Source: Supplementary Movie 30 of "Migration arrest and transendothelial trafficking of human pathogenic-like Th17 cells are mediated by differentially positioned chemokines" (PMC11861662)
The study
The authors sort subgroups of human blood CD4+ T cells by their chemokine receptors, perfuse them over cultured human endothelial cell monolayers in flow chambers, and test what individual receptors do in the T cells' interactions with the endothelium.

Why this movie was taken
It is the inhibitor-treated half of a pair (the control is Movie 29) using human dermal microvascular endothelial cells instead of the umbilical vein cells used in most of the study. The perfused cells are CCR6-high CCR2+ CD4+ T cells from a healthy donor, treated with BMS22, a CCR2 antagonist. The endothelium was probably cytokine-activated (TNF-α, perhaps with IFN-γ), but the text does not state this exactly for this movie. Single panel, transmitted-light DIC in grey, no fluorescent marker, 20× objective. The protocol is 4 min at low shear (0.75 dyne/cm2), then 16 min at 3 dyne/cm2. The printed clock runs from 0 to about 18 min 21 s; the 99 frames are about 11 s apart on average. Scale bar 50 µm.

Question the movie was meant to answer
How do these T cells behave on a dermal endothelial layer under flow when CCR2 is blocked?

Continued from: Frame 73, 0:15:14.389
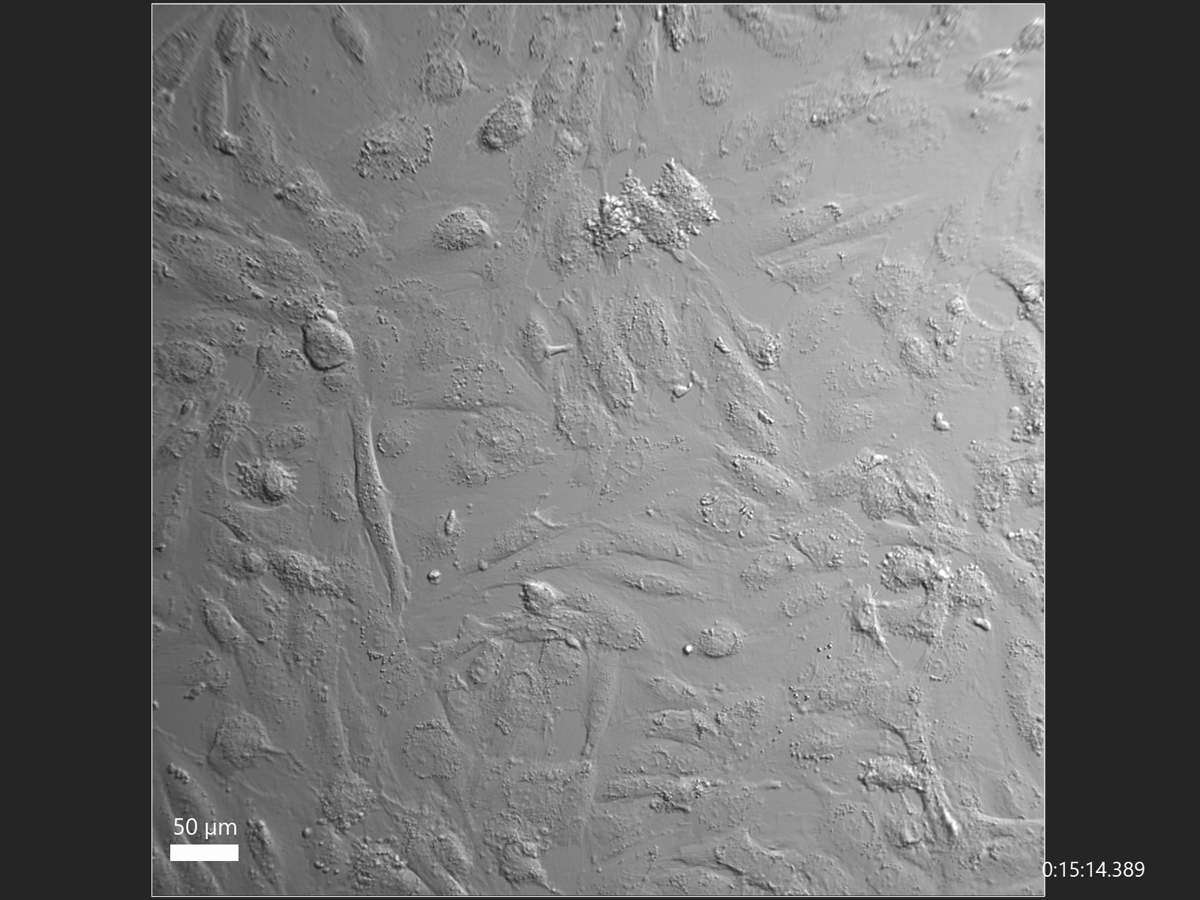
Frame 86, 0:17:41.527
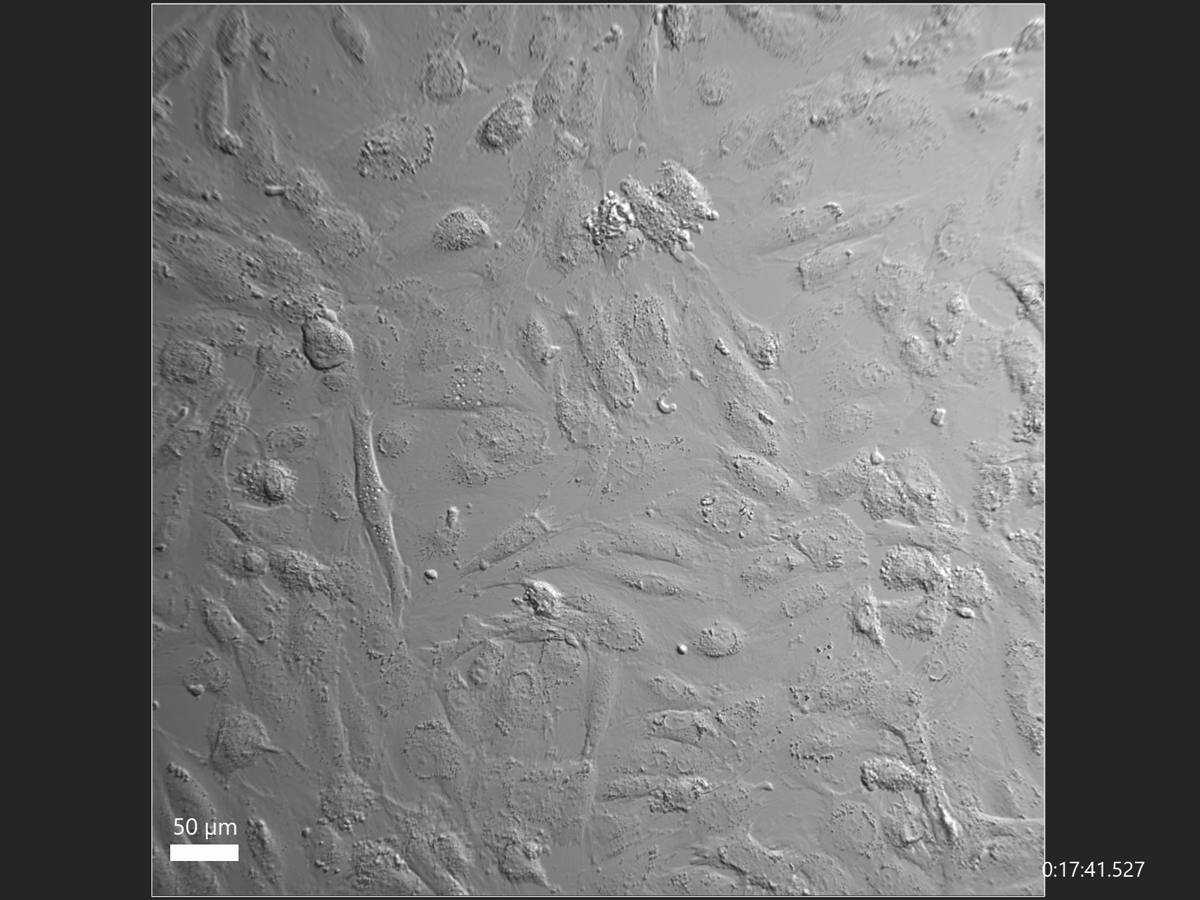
The surviving T cells are still searching under BMS22, some creeping over the endothelium and some lying lower against it. The central crawler with the short tail curls, stretches, becomes forked and then bends into a crescent, travelling about 20 µm. The wedge-shaped cell near the margin moves about 15 µm and ends compact against an endothelial edge, while the star-like cell changes outline almost in place.

The thin rod puts out several prongs from about 16:22, then shortens by 17:20 into a low, fan-shaped body against its endothelial neighbour, with weaker relief than before. This could be spreading along the surface or the start of insertion at that border; the movie does not decide. The first polarised cell remains grey and changes shape near the same endothelial nucleus, still consistent with lying beneath it.

Adhesion and motility persist, so blocked CCR2 signalling could be slowing the step into a junction, but only the untreated control can test that.

The raised endothelial mound becomes coarsely blebbed by 17:41, and blebs enlarge on the upper clump, probably reflecting cortical contraction in stressed or dying cells.

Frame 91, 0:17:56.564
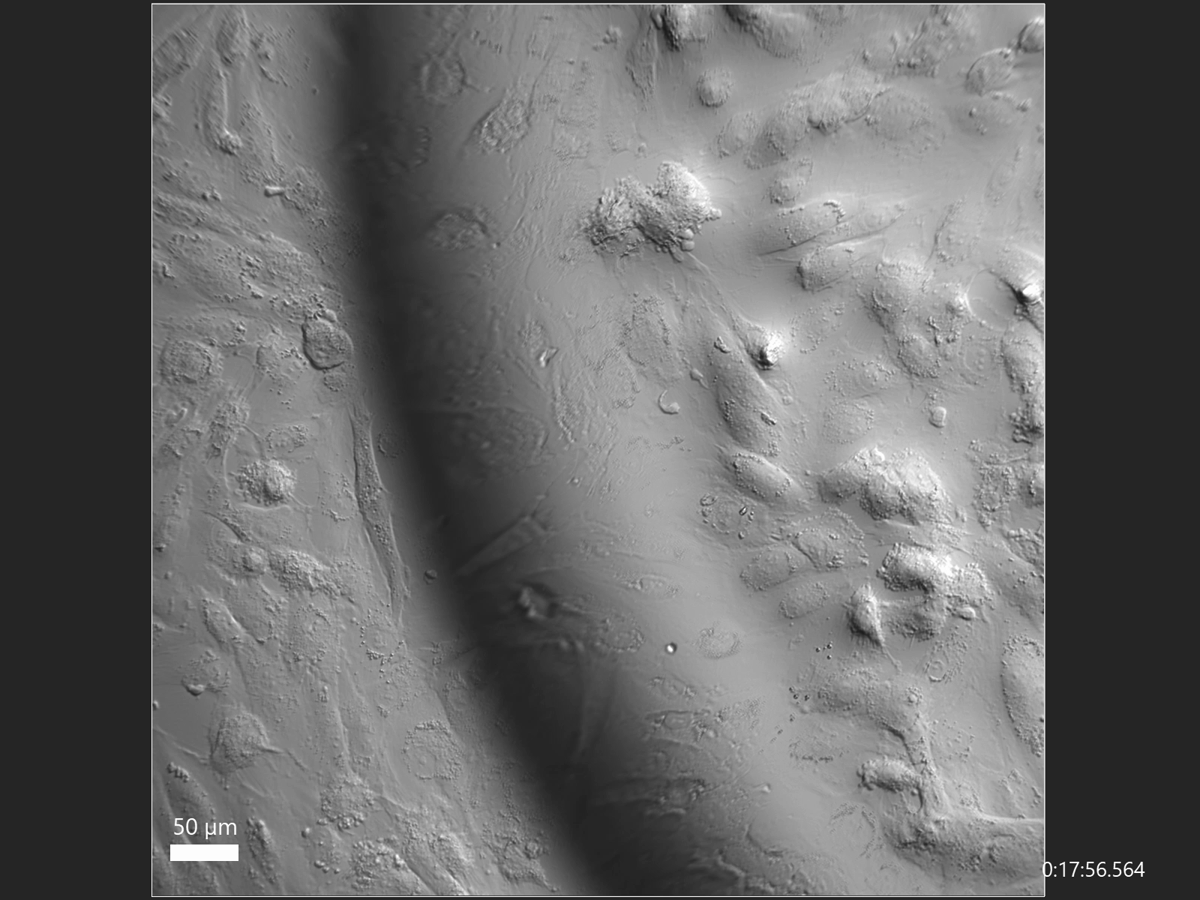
The T cells' controlled-flow test is effectively over: most hold with little shape change until 17:53, then a curved front sweeps in within about three seconds, most likely an air-liquid boundary. One small round cell had already begun to slip, moving about 8 µm in nine seconds by 17:51, too fast for crawling and probably sliding or rolling on weak bonds. On the probable air side, cells stand out as smooth mounds, as if a thin liquid film drapes over them; that exaggerated relief is optical, not sudden swelling.

A moving meniscus pulls on cells by surface tension, often far more strongly than 3 dyne/cm2. The crescent-shaped central crawler, the star-like cell and the compact cell near the margin are still in place behind the front, so their adhesion has survived its first passage despite BMS22. Cells within the dark band cannot be scored.

From here, detachment or flattening cannot be credited to CCR2 blockade, and relief no longer tells whether a cell has crossed. Up to this point, one cell had probably crossed and a few others had darkened in ways that fit crossing without proving it.

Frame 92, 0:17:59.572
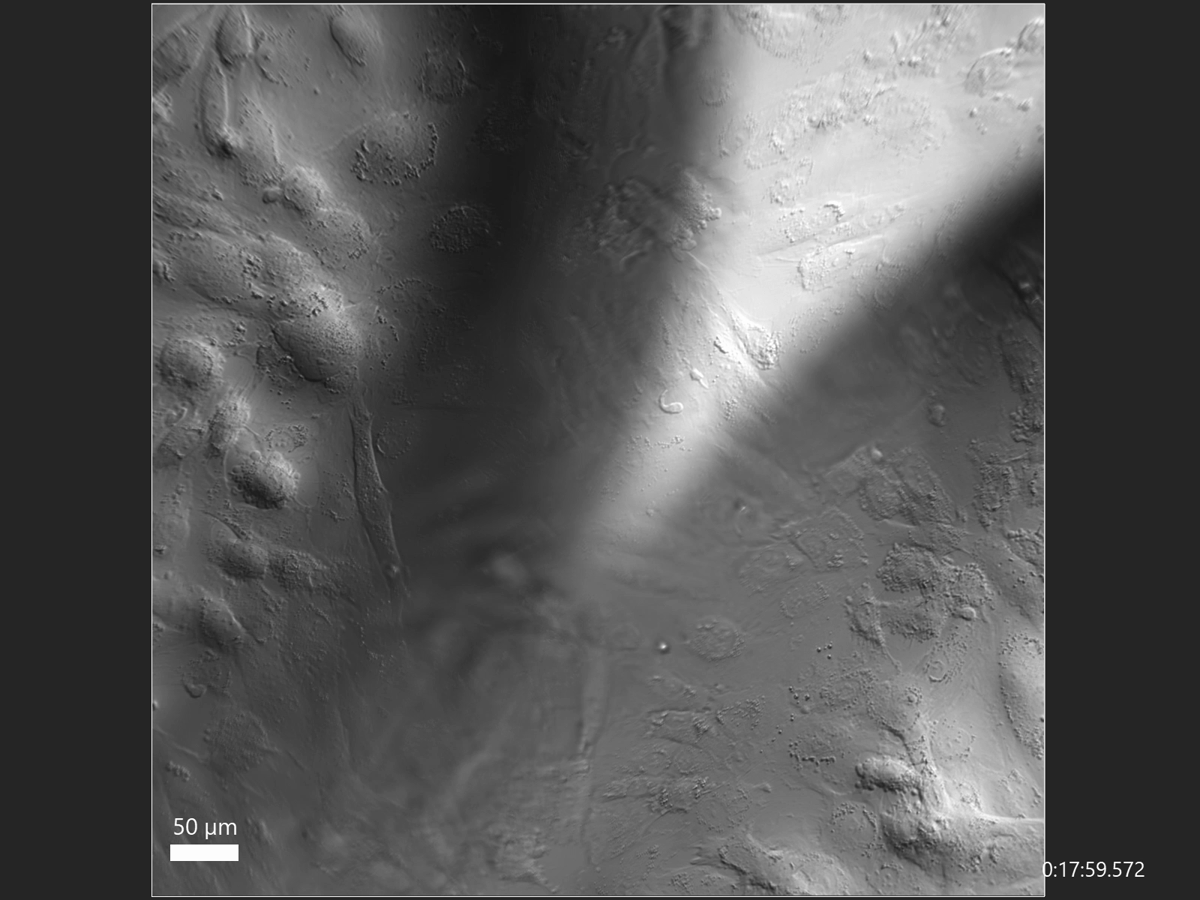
The bound T cells that can be seen withstand a second pass of the liquid boundary within three seconds. Their adhesion, presumably through integrins, therefore holds under BMS22 against a force that probably exceeds the set shear. The crescent-shaped central crawler, the star-like cell and the compact cell near the margin keep their positions and outlines. The small round cell that was already slipping shifts about another 6 µm, which still fits weak, sliding bonds.

The endothelial mounds downstream of the first front now look flat and granular again, while cells on the opposite side bulge in turn. Such rapid reversal supports the earlier reading of a thin film draping over the cells, with liquid returning on one side and draining on the other, rather than true swelling or contraction. The blebbed clump also remains attached, as do the dark granular bodies on and beside the elongated central endothelial cell, which were there before the T cells arrived and belong to the endothelium.

T cells within the dark bands, including those beside the long spindle-shaped cell, cannot be scored, and none is seen crossing.

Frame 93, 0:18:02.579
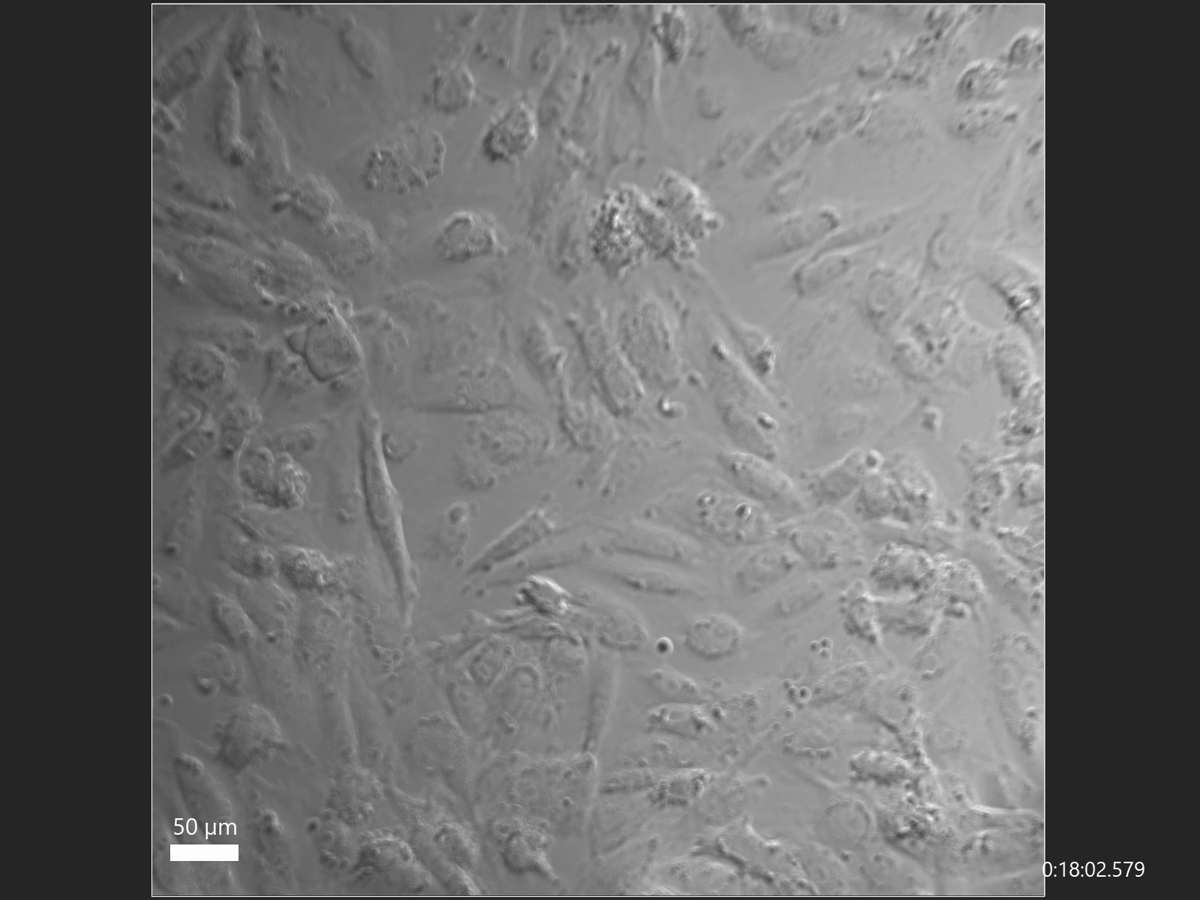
The liquid boundary has sorted the bound T cells. The round, raised cell beside the long spindle-shaped cell, held there for about 13 minutes, is gone, probably pulled off by the meniscus. Its grey, flattened neighbour over the endothelial nucleus, about 60 µm away, is still at its site. That contrast fits the flattened cell lying beneath the endothelium, shielded from the pull, although firmer spreading on top could also hold it.

With the field evenly covered again, probably by liquid, the crescent-shaped central crawler, the star-like cell and the compact cell near the margin are still in place. The small round cell that was slipping now stays put; its bonds may have held once the surface-tension pull passed.

The smooth mounds have become flat, granular endothelial cells within three seconds, which confirms that their bulge was optical. The blebbed clump remains attached, and no wholesale peeling is evident.

Slightly softer focus makes subtle flattening hard to judge, and three seconds is too short to assess crawling or crossing.

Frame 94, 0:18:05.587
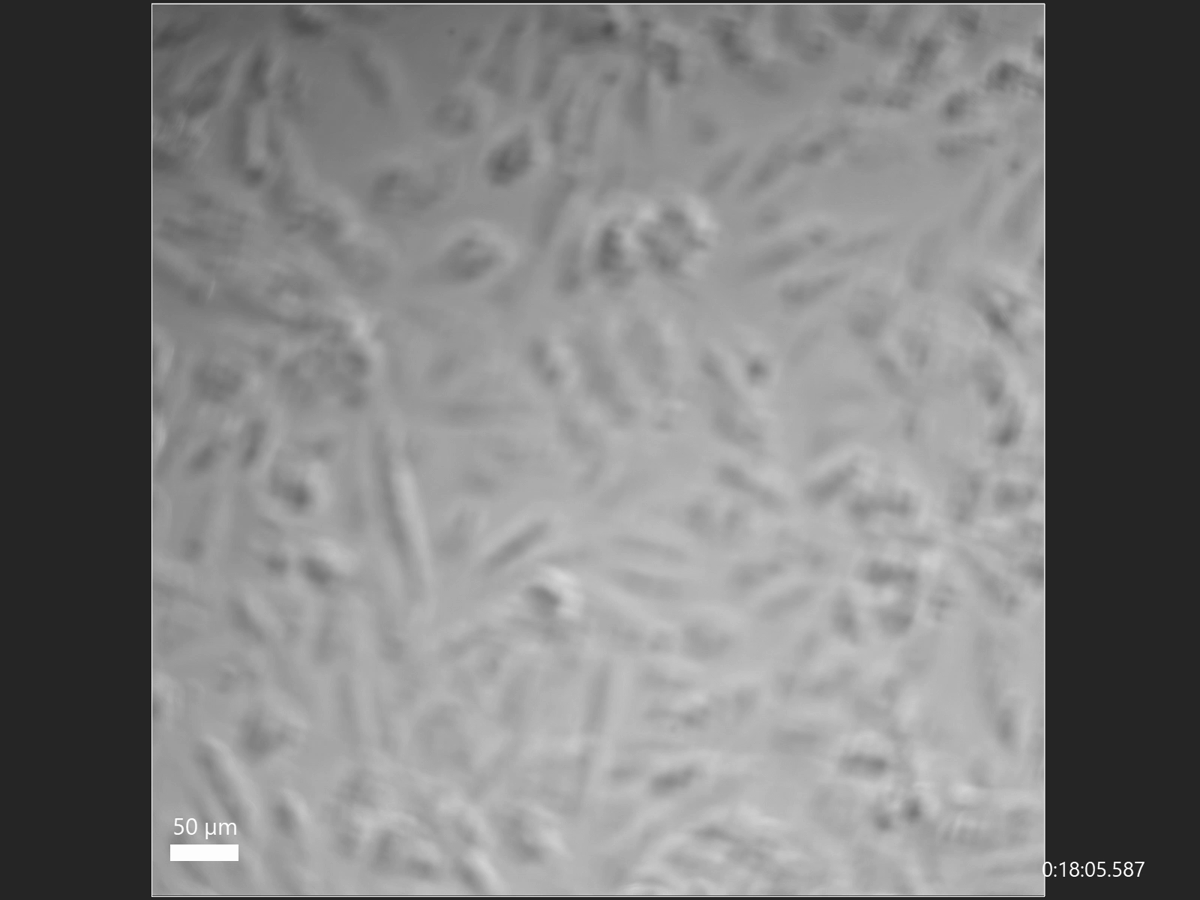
The system shows no interpretable biological change in these three seconds: the whole field drops out of focus, probably because the chamber flexed or the focus was moved, so T-cell adhesion and crossing cannot be scored. The larger endothelial landmarks persist, including the long spindle-shaped cell, the blebbed upper clump and the raised mounds, so the monolayer has not peeled away wholesale.

Cells around the edges appear to shift inward together, by roughly 10 to 20 µm at the upper and left sides. That is far too fast and too coordinated for crawling or endothelial contraction, and fits a change in magnification with defocus.

The crescent-shaped crawler leaves only a faint trace, and the small round cell that slipped earlier cannot be made out. Neither can be called detached here, and the loss of T-cell relief is not transmigration. The last reliable view still has several T cells bound under BMS22, including the flattened one that has probably crossed.

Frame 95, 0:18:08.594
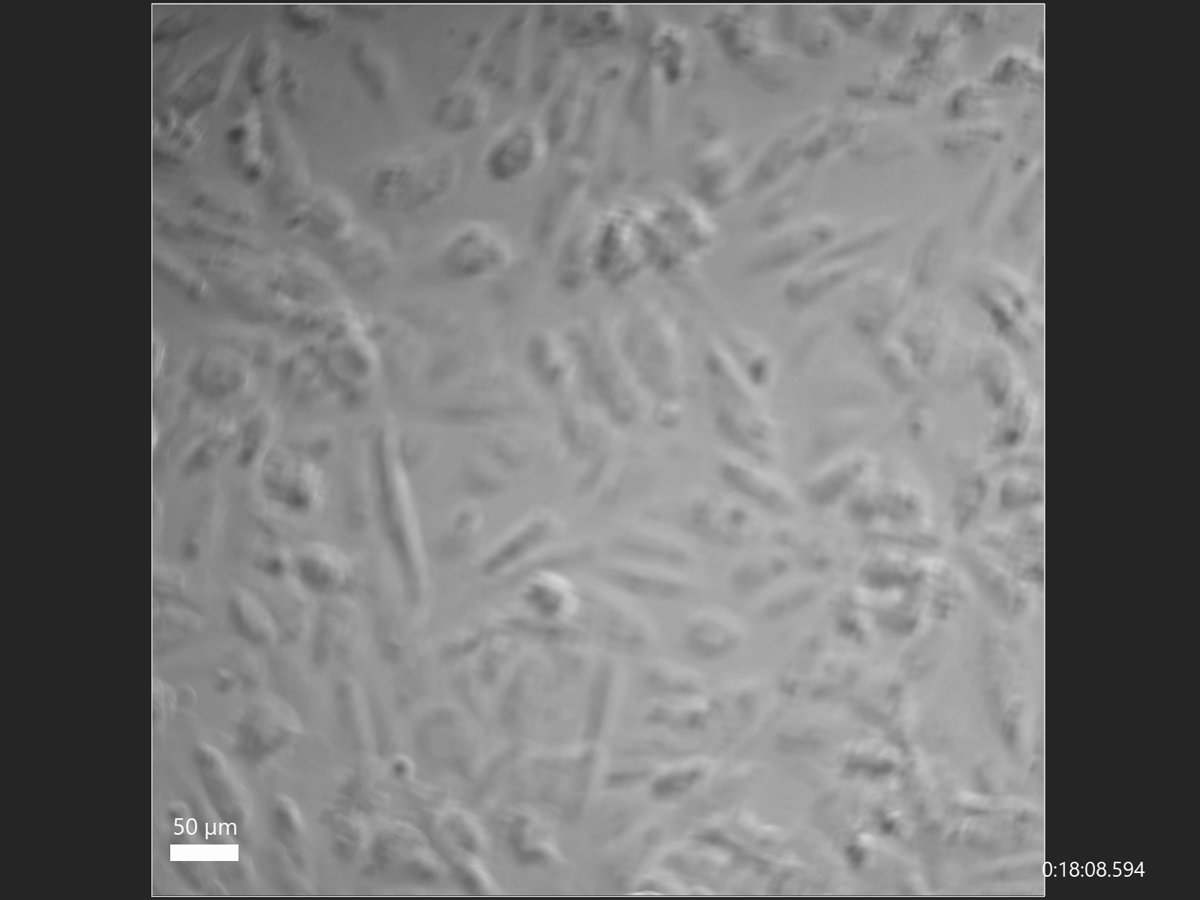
The monolayer and some T cells have stayed attached through the disturbance. As focus partly returns, the long spindle-shaped cell, the blebbed clump and the raised mound reappear at their sites, supporting the earlier reading that the blank view was optical rather than wholesale detachment. The mound's edges sharpen and the clump's two parts look joined again, but three seconds of refocusing cannot be read as fresh blebbing.

The flattened cell near the spindle-shaped cell and the star-like cell can both be made out at their sites. A soft body also lies where the crescent-shaped crawler was, so that cell probably still holds, though its outline is unreadable. A round, sharp-edged body appears on the lower endothelium; it may be a held T cell that defocus had hidden, or a newcomer, a bubble or debris. A blurred shape above the clump probably lies over the focal plane and may be drifting.

The small round cell that slipped earlier is not seen at its site, but focus is too poor to call it lost. Low relief here reflects focus, so crossing cannot be judged.

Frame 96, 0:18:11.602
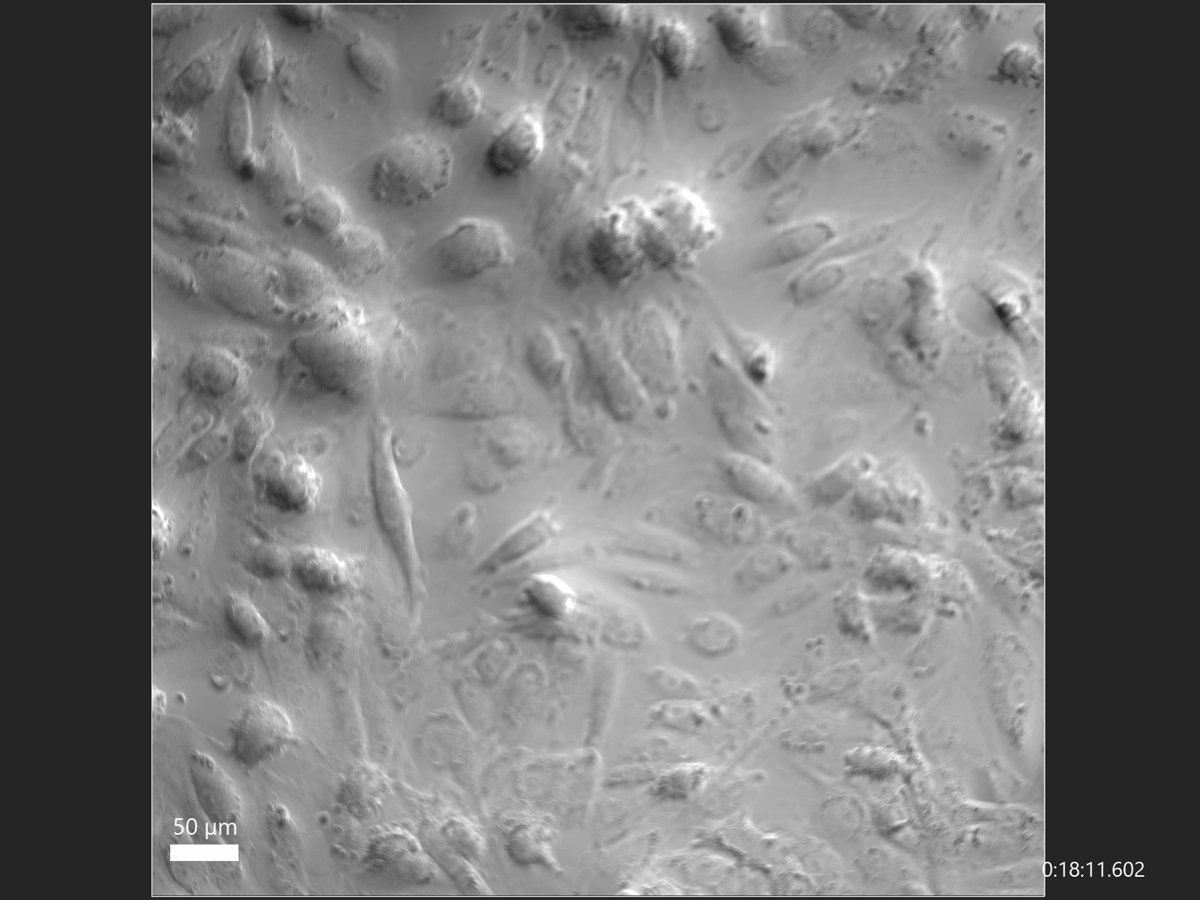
The endothelial layer and several T cells prove to have stayed attached, now that focus has returned. The long spindle-shaped cell is intact and the clump is still two coarsely blebbed lobes, confirming that the blank view was not detachment. The star-like cell, the compact cell near the margin and a flattened cell near the opposite margin hold their places. The curled outline near the spindle-shaped cell sits where the flattened, probably crossed T cell was, so it too is still there. A rounded body at the crescent crawler's site suggests that this cell has drawn in but not let go.

The small round cell that had been slipping is gone from its site, so its weak bonds have failed since 18:03. The round, sharp-edged body on the lower endothelium is also gone within three seconds and was probably a loose cell, bubble or debris.

Endothelial cells across the upper and left areas stand up as mounds while the lower layer looks flat; that is too fast for contraction and probably reflects focus or another thin film. The raised granular body beside the tapered endothelial cell was present before the T cells and only looks taller.

